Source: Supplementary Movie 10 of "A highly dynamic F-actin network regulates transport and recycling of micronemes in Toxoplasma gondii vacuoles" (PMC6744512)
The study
The authors film Toxoplasma gondii tachyzoites replicating inside a parasitophorous vacuole in human foreskin fibroblasts. They label F-actin and parasite proteins to ask what happens to the mother cell's material when daughters form, and whether F-actin is involved.

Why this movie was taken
It compares untreated vacuoles with vacuoles given drugs that act on F-actin. Live SIM. Rows: C, untreated control; JAS, jasplakinolide (stabilises F-actin), 200 nM, 1 h at 37 °C; CD, cytochalasin D (disrupts F-actin), 2 µM, 1 h at 37 °C. Columns: left, merge; centre, F-actin (orange, actin chromobody-Emerald); right, MyoA-SNAP (cyan), a myosin motor used as a marker of the inner membrane complex and labelling the parasite periphery. Vacuoles are at the four-parasite stage. The residual body lies where the posterior ends of the parasites meet; red arrows in the C and JAS rows are the authors' pointers there. The printed clock runs from 0 to about 1 min 45 s over 50 frames, about 2.1 s apart. Scale bars 5 µm.

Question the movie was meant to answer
How do F-actin and MyoA-positive material look and behave in the vacuole with and without each drug?

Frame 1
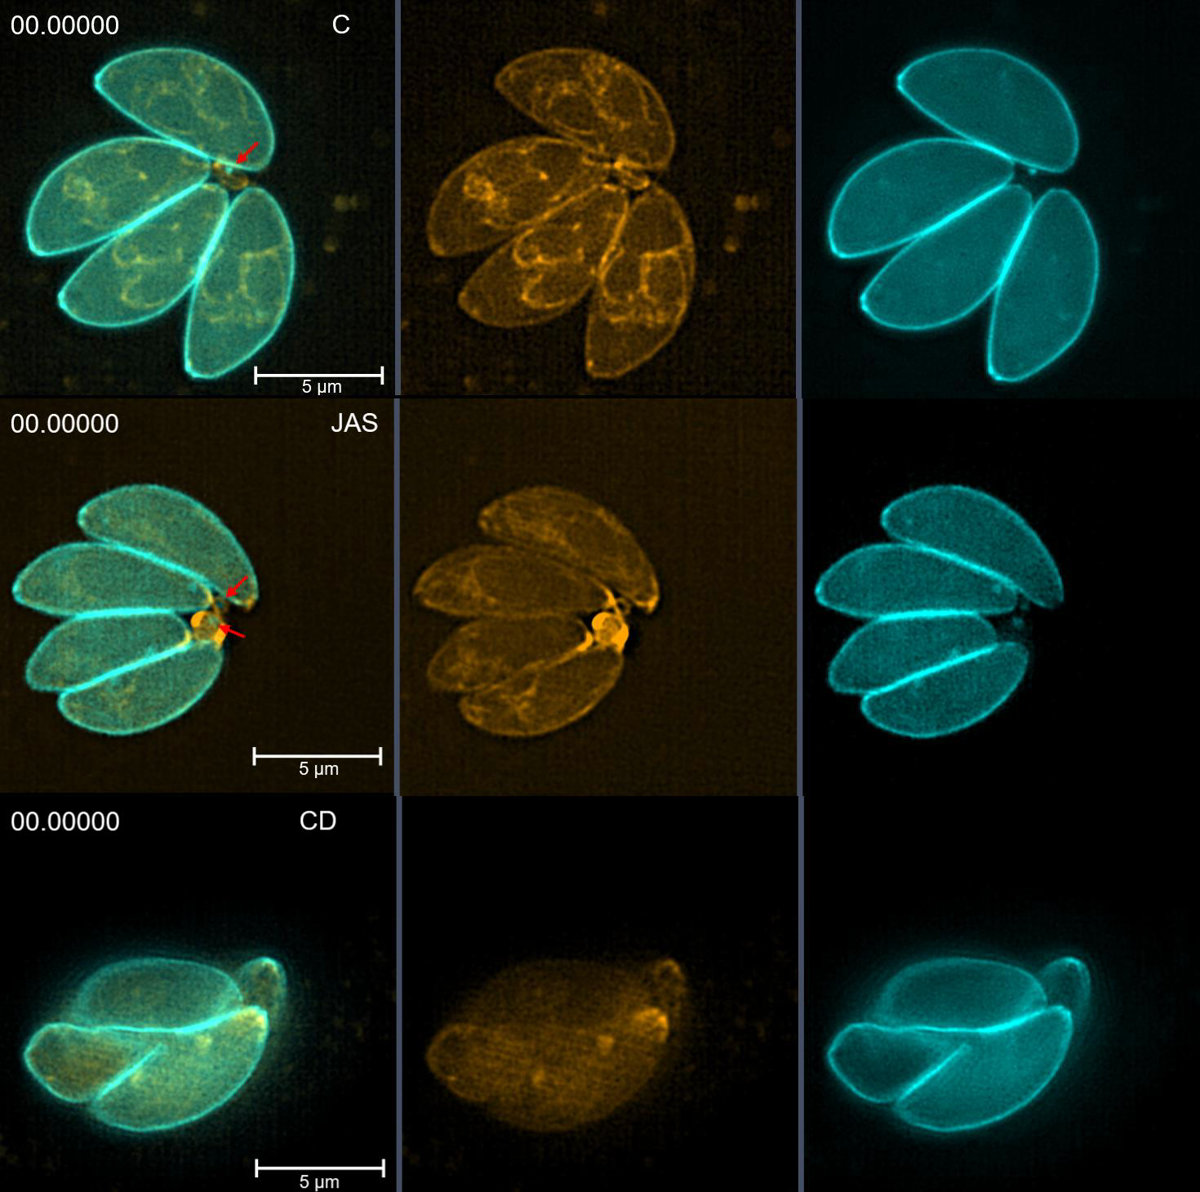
Toxoplasma tachyzoites divide by building two daughters inside a mother, so four sisters come from two rounds of division. They normally stay joined at their posterior ends by a residual body, and F-actin is known from other work to connect them and support their synchrony and material exchange. MyoA sits beneath the plasma membrane with the inner membrane complex, so it outlines each parasite. The drugs test whether the residual-body network and the MyoA-positive material in it depend on actin turnover or on filaments themselves.

The untreated parasites form a rosette, with chromobody-labelled filaments looping through each cytoplasm and gathering at the residual body, where a small MyoA spot lies against the posterior edge of the top parasite. No daughter outlines show in MyoA, though MyoA joins buds only at the end of division (PMC2622761), so early budding is not excluded.

After an hour in jasplakinolide, F-actin forms a bright, rounded residual-body structure with strands reaching the posterior ends, while the cytoplasmic loops are sparser. Stabilised filaments have probably collected there, although untreated vacuoles can also carry actin rings in the residual body (PMC5375643). One faint MyoA spot overlaps this mass and another sits at its neck.

In cytochalasin D, the chromobody is mostly diffuse with a few foci and a bright cap at one parasite's pole, consistent with lost filaments, and the parasites overlap without a rosette. Their MyoA outlines remain, so peripheral MyoA does not visibly require this network. Movement cannot be judged yet.

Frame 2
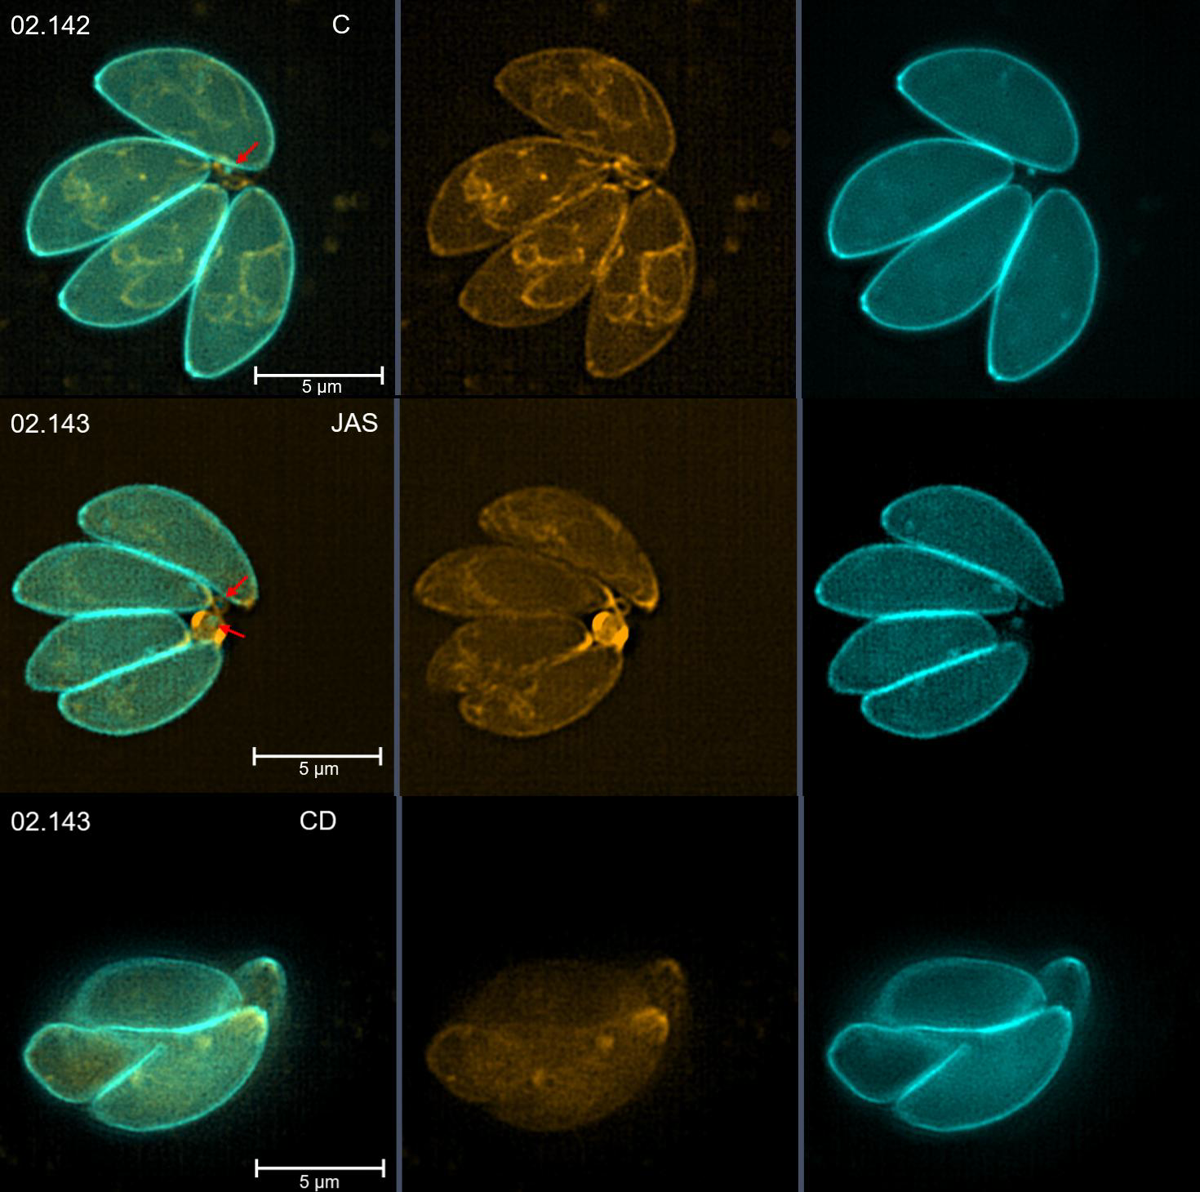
In the untreated parasites, the actin network is remodelling within about two seconds while the cells themselves stay put. The cytoplasmic loops change outline, most clearly in the two lower sisters, and the strands crossing the residual body rearrange. Filaments could be sliding or bending under myosin pull, turning over, or drifting through the thin focal plane; two frames cannot separate these. The MyoA spot in the residual body barely moves.

In jasplakinolide, the rounded actin mass and its thick strands hold their shape, as expected of stabilised filaments, yet finer strands in the lower parasites shift. The drug therefore has not immobilised the whole network: stable filaments can still be carried or flexed. Small MyoA spots are now clearer in the top parasite and near the border between the lower two, perhaps mobile material entering focus.

In cytochalasin D, the actin foci and MyoA outlines stay in place, with no visible network remodelling.

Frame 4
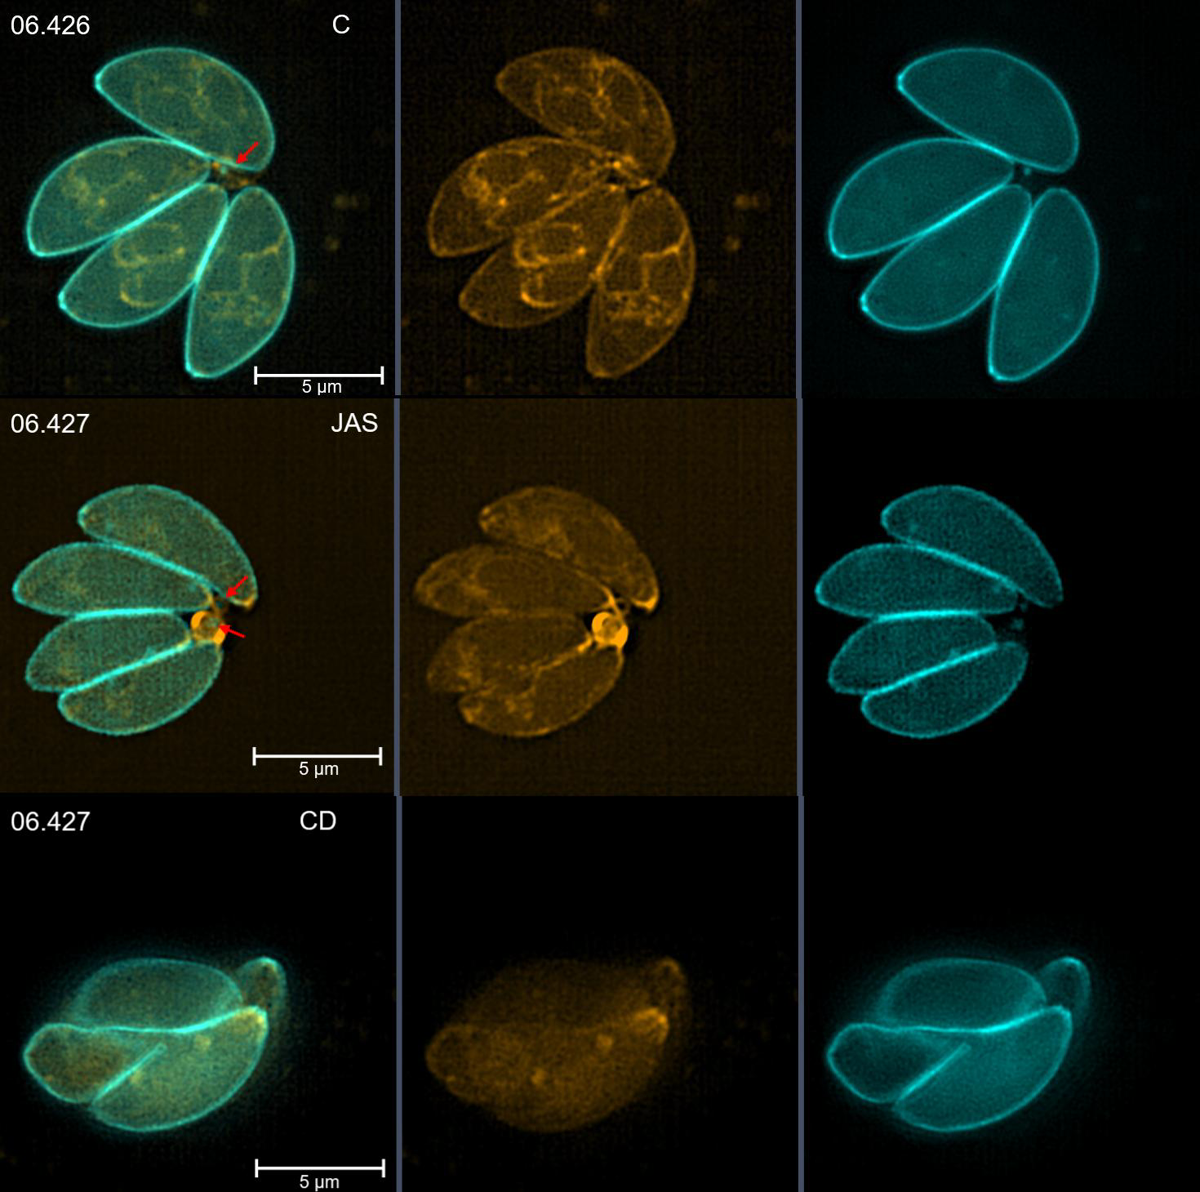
The untreated parasites keep reshaping their actin network on a scale of seconds while their bodies and posterior attachments stay fixed. In the sister second from the right, the lower loop opens into a hook; in its right-hand neighbour, the strand linking the upper filament to the lower meshwork fades, although the upper filament persists. Some bundles thus outlast their connections, which suggests local remodelling rather than collapse, though a strand could also have left the focal plane. The MyoA spot in the residual body slips about 0.2 µm along the top parasite's posterior edge, and a gap now separates it from that edge. It is probably a vesicle held loosely there, although less haze also makes the gap easier to see.

In jasplakinolide, the rounded actin mass and its anchoring strands remain, while finer filaments still shift inside the parasites. A MyoA spot overlaps the dimmer centre of the mass, so stabilised actin may surround MyoA-positive material. The spot in the top parasite is fainter but still present, slightly farther from the apical end, so small MyoA-positive material may still move under this drug.

In cytochalasin D, the actin foci hold their places and no filaments reappear, strengthening the case that the movement in untreated cells belongs to the filament network.

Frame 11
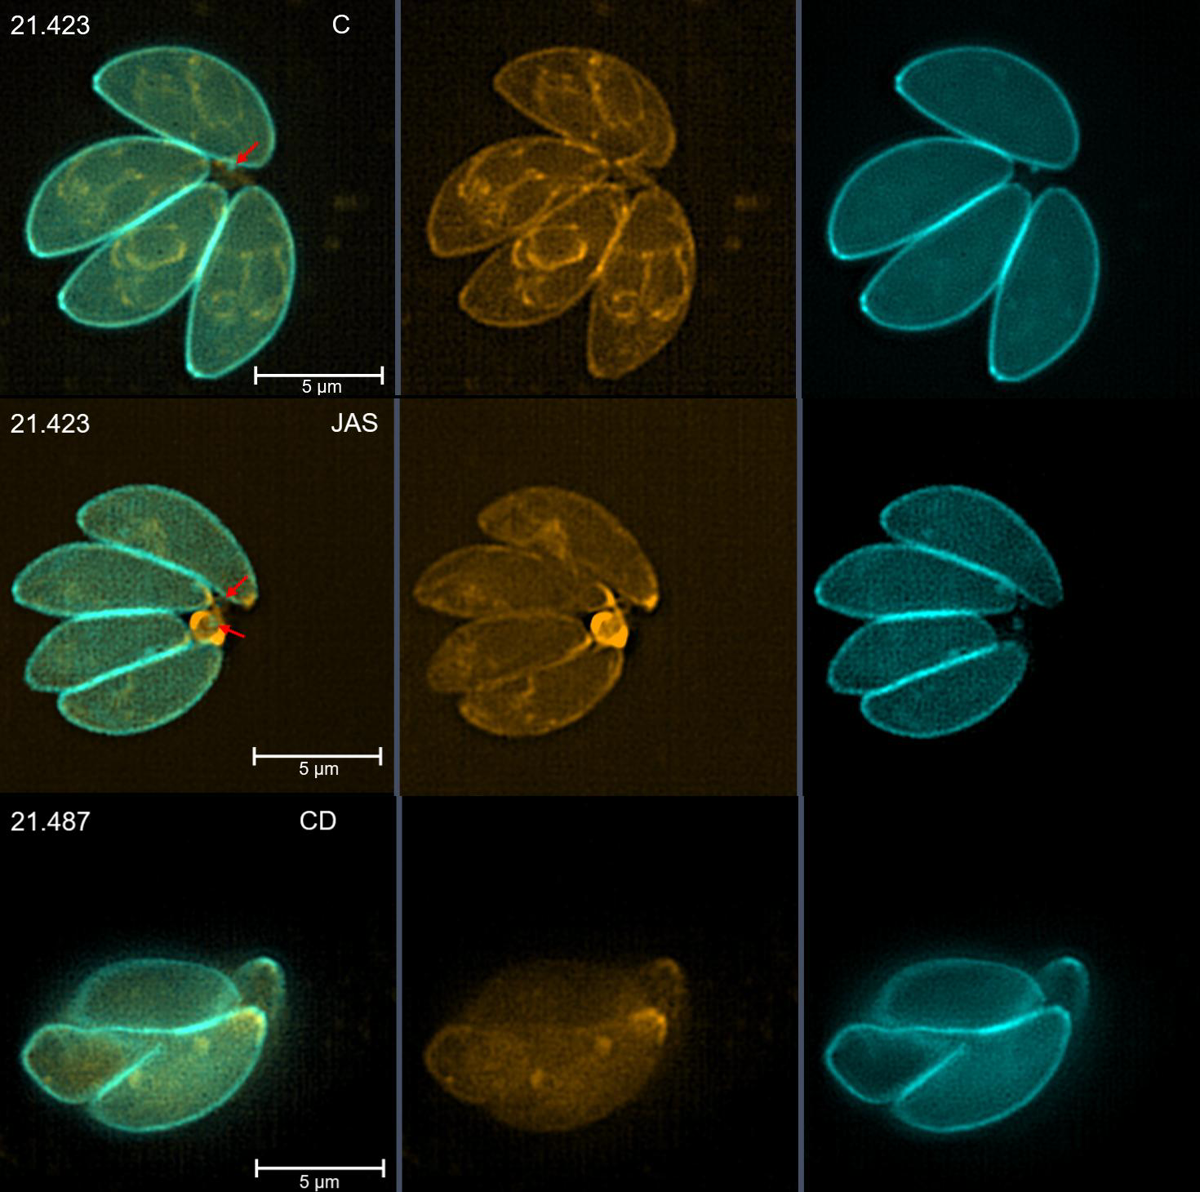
The untreated parasites have rebuilt much of their cytoplasmic actin within 15 seconds while their bodies and attachments stay fixed. In the sister second from the right, the separate loops and lower hook give way to an oval ring; her right-hand neighbour gains a small ring toward its apical end, and the top parasite a lengthwise strand. Other work places Formin 2-driven actin assembly at the Golgi, near the apicoplast (PMC6372287), so these loops may be filaments assembled and pulled around organelles, though focal drift could contribute. In the residual body, the MyoA spot returns to the top parasite's posterior edge by 13 s and stays docked, as material being taken back might do, although fusion is not shown.

In jasplakinolide, the rounded mass and the long strand along the border of the lower sisters persist, while actin in the top parasite condenses into a branched bundle. One MyoA spot still overlaps the mass. Another, in the top parasite, now lies about 0.8 µm from its starting point, farther from the apical end; it dropped out of view on the way, so its identity is probable rather than certain. No filament clearly coincides with it. Stabilised actin therefore has not obviously stopped small MyoA-positive material from moving.

In cytochalasin D, the foci and outlines hold still, with no comparable reorganisation.

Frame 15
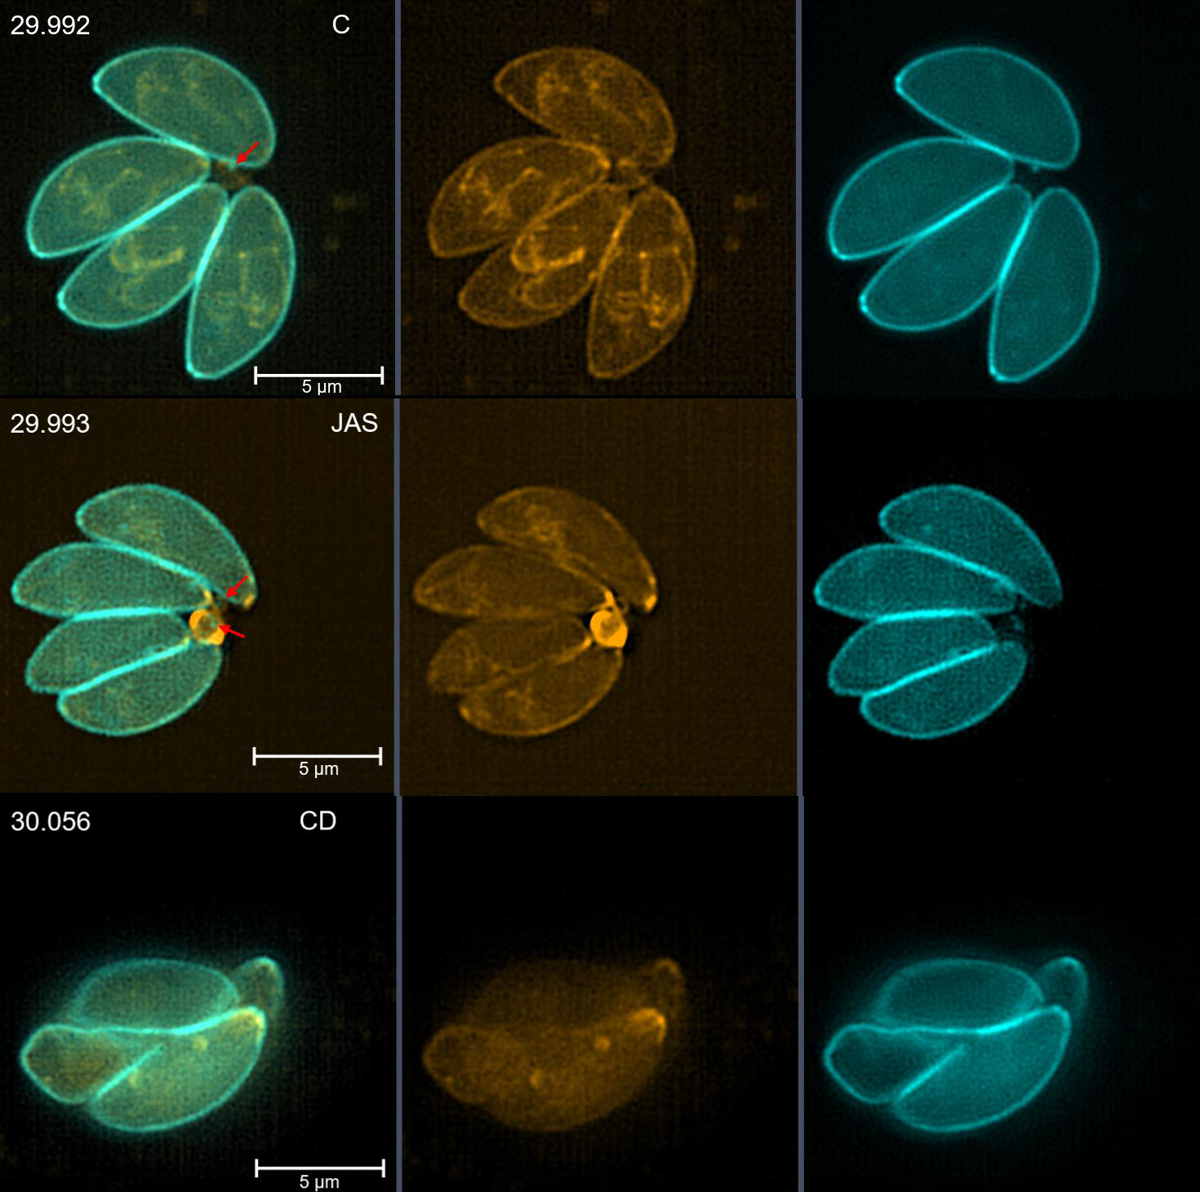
The untreated parasites keep recycling the same cytoplasmic region through different actin arrangements, while their bodies and attachments hold still. In the sister second from the right, the oval ring opens over about eight seconds into a hook with a thick lower bar. Her right-hand neighbour keeps a strand hanging from its crossing filament, but the small apical-side ring becomes a bent tangle. Because a stable strand sits beside reshaping loops, whole-cell drift alone is an unlikely explanation; bundles are probably being bent, pulled or locally turned over. In other work, bleached cytoplasmic actin recovers in about 20 seconds (PMC5375643), so turnover could contribute over this interval. MyoA outlines change little and the residual-body spot stays docked.

In jasplakinolide, the rounded mass is unchanged and the strand along the border of the lower sisters is still there. In the top parasite, the branched bundle gives way to a compact apical-side patch, showing that some filaments remain mobile. The MyoA spot in that parasite has stopped advancing, and the other still overlaps the mass.

In cytochalasin D, foci and outlines remain fixed, without comparable remodelling.

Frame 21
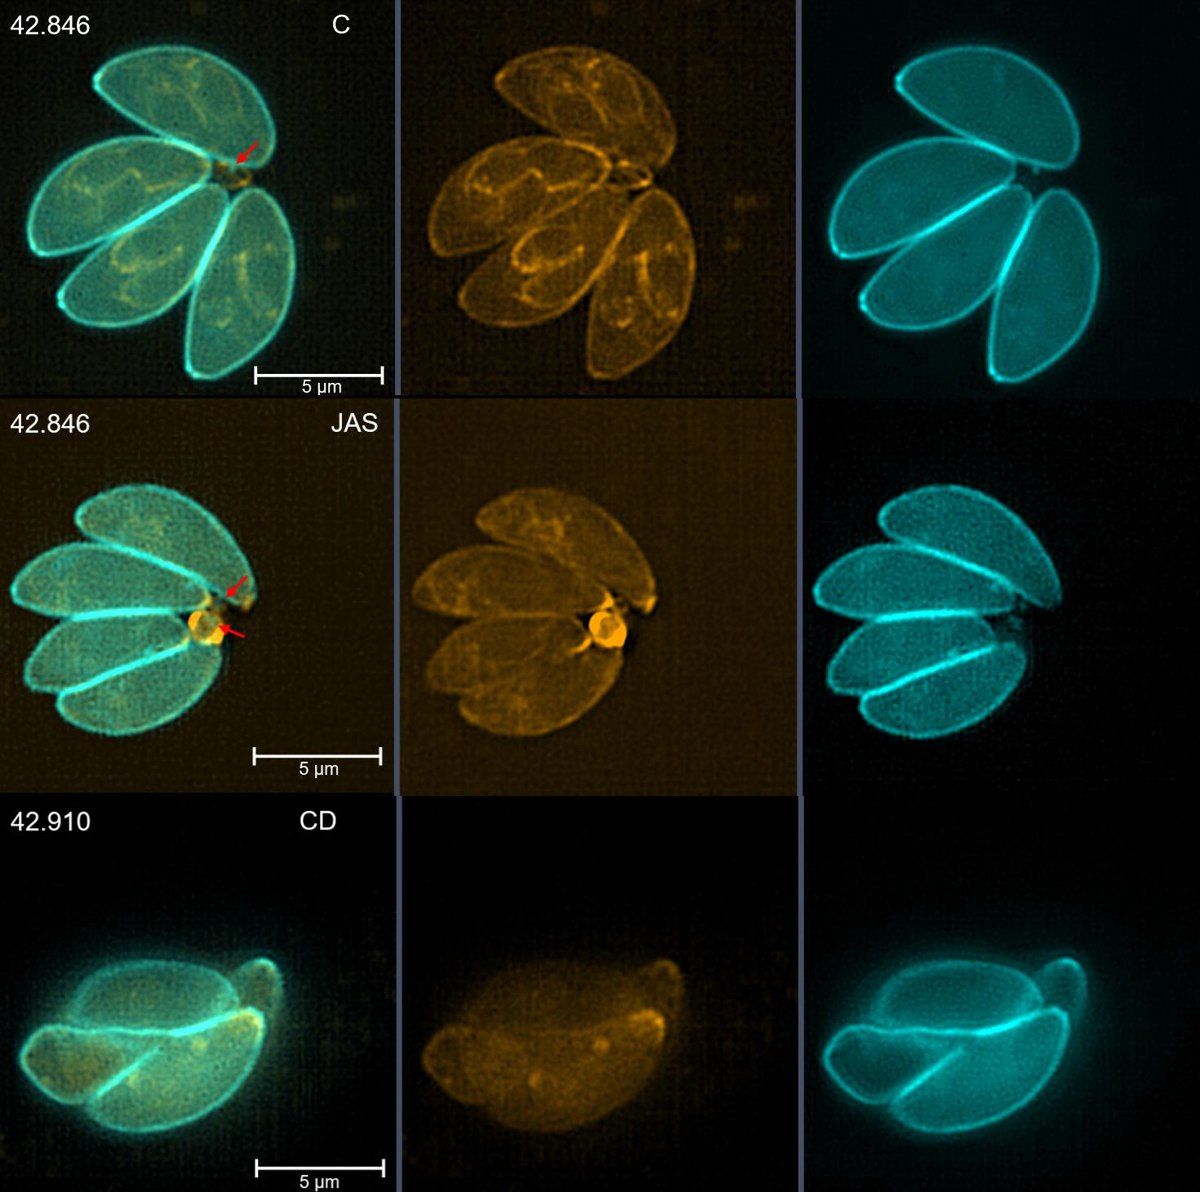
The untreated sisters are now extending actin toward the residual body as well as reshaping local loops. In the left-hand sister, the mid-cell tangle gives way over several seconds to a long, wavy strand running to the posterior end, and the residual-body actin resolves into a clear loop between the parasites. Such strands could link cytoplasmic and residual-body actin, although continuity between them is not shown. In the two lower sisters, the thick-barred hook widens into a thinner loop, while the crossing filament and apical-side mesh reduce to a curved lengthwise strand and small foci. Assembly, motor-driven straightening or rotation into focus could all contribute. MyoA outlines and the docked residual-body spot barely change, so this remodelling does not visibly move the periphery.

In jasplakinolide, the rounded mass and the top parasite's apical-side patch persist, but from about 34 s the strand into the lower sisters shortens to a stub beside the mass. Flexing or loss from the focal plane could explain this, as could breakage. The MyoA spot in the top parasite fades from view by the end of the interval.

In cytochalasin D, foci and outlines remain fixed.

